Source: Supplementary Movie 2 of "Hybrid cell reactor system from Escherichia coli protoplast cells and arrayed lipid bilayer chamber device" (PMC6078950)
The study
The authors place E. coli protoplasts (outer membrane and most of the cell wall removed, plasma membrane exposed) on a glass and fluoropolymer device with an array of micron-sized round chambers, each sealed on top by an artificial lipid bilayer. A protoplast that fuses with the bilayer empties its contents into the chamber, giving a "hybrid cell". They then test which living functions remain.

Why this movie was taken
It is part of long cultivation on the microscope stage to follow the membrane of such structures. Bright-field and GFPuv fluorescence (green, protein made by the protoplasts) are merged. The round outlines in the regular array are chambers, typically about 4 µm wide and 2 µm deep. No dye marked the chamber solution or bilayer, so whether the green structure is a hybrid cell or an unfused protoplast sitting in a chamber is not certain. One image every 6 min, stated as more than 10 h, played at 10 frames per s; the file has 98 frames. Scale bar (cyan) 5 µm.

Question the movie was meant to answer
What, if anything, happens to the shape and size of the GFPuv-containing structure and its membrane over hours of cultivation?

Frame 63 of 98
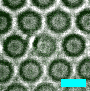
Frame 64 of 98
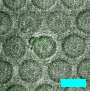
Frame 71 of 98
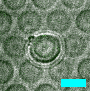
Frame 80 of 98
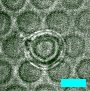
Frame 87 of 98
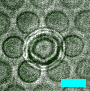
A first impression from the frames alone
Abrupt one-sided membrane protrusion after six hours at constant size. Seen: the body stays about 4.5 to 5.0 µm wide for roughly 6.3 h. From about frame 65 a thick dark edge advances on one side, the outline reaches about 6.1 by 5.5 µm at frame 71, and the outermost fringe reaches about 8.2 µm near frames 83 to 85 before expansion stops. Neighbouring chambers keep their size. Known: a bilayer stretches only a few percent, and giant E. coli protoplasts normally enlarge steadily. Inference: a lag, burst and stop fits sudden access to a membrane reserve, a lost seal followed by spreading over the polymer, or switched-on swelling, better than continuous growth. Height is unseen, so flattening could explain part of it.

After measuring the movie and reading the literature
Chambered bacterial body swells late, losing green signal
In the one body filmed, a wall-less bacterial structure (or its fused hybrid) kept its size in a tiny chamber for over six hours, then spread beyond the chamber within about two hours while its green protein signal faded several times faster than before.

What cannot be tested comes first: there is one body, no height data, no membrane dye and no inhibitor, so the cause of the event stays open.

An E. coli protoplast, or the hybrid formed when one fuses with a chamber, glows green in one well of an array. The first reader saw it hold its size for about six hours and then push out. After drift correction this is right. The edge stays near 2.1-2.35 µm on the right and lower sides until frame 64, exceeds its earlier scatter from frame 66, and reaches about 3.1-3.2 µm by frame 71. The top lags and follows later; growth fades by frames 82-85. It is a fast start that slows, not a burst with a sharp stop. At similar chamber contrast the late body is still larger, so refocusing alone does not explain it.

Two further facts bear on the interpretation. The green signal, corrected for brightfield bleed-through, falls about seven-fold in the core between frames 62 and 85. It declines several times faster than before: 3.4-5.3 times on a linear scale, 6-15 times on a log scale. The change falls somewhere in frames 55-65, so it may come slightly before the visible expansion. Frame 63 is the largest outlier of the movie, and 5 of 6 nearest chambers lose rim contrast across it while 7 second-ring chambers change little (p=0.035). A similar-sized contrast change occurs later, so this is suggestive only.

The best reading, about 55% likely, is swelling out of the well after confinement or seal was lost, with GFP diluted or leaked. By the end the newly covered zone is as green as the centre, which fits dilution. The images are confocal, so growth upward out of the slice could also dim the centre; active growth of a live protoplast remains the main rival (about 25%). A membrane reserve has no direct support.

Movie 1, the only other movie, does not show it (0 of 1), though its compression makes that weak.

The source paper already reports expansion and protrusion, citing these movies, and warns that the structures may be intact protoplasts. All five figures were viewed and none plots this event. Giant E. coli protoplasts grow steadily to this size with rising GFP. What is left as new is the time course and the faster GFP decline, in one body. The finding is therefore mainly in the source paper.

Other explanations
1. Active growth of a live unfused protoplast that finally clears the rim (about 25%). For: the paper reports 23% of intact protoplasts change shape within 15 h, and giant E. coli protoplasts double volume in 1.12 h. Against: 80-85% of those changes come within 3 h; GFP should rise, although upward growth out of the slice could hide that. 2. Membrane or solvent reserve drawn from nearby surface (about 10%). For: lipid was applied in hexadecane; 5 of 6 nearest rims fade just before the edge moves. Against: the sixth did not, rim contrast does not measure lipid, and shading by a tall object could do it. 3. Flattening at constant area or volume (about 5%): not excluded; thicker dark bands and more fringes argue against it only by inference. 4. Pure refocus artefact (about 5%): size differs at matched chamber contrast and grows over many frames. Photodamage to the membrane is compatible with the best reading and untested.

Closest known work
Nearest: PMC6078950 (source, opened passages): the same event in words; left over are the time course, the accompanying GFP decline and the outlier frame, all n=1. PMC6463199 (opened): E. coli giant protoplasts grow from about 3 to 11 µm in 8 h with GFP rising; same cell type and size range, differs in steady growth without a lag. PMC7991099 (passages opened): wall-less E. coli in a microfluidic device expand and then lyse in 9-12 h in air; similar expansion and failure, different confinement. PMC4244569 (passages opened): E. coli L-forms make protrusions and divide; no division here. PMC7264237 (passages opened): other species, enlargement with vacuoles free of injected fluorescent protein, and rapid enlargement and collapse in one medium. PMC7434903: search abstract only.

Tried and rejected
Measurements against my reading: the GFP break is not securely at frame 64; four linear fits give frame 60 or 62, log fits 61-65, and the rate ratio shrinks from 12-15 to 3.4-5.3 with scale choice. The sixth nearest chamber did not fade, and one second-ring chamber fell by 5.8. The nearest-minus-second-ring contrast difference also makes a larger change of opposite sign near frames 79-81, so the contrast step at 63 is not unique. Movie 1 loses GFP as its chambers come into contrast, so focus can mimic GFP loss; here the core changes only from 9.6 to 8.5 across frame 63 and then falls over 20 frames. Rejected: GFP entering neighbours (raw rise in a check is brightfield bleed-through; corrected values within about 0.6 of background); slow growth in frames 1-40 (stage drift).

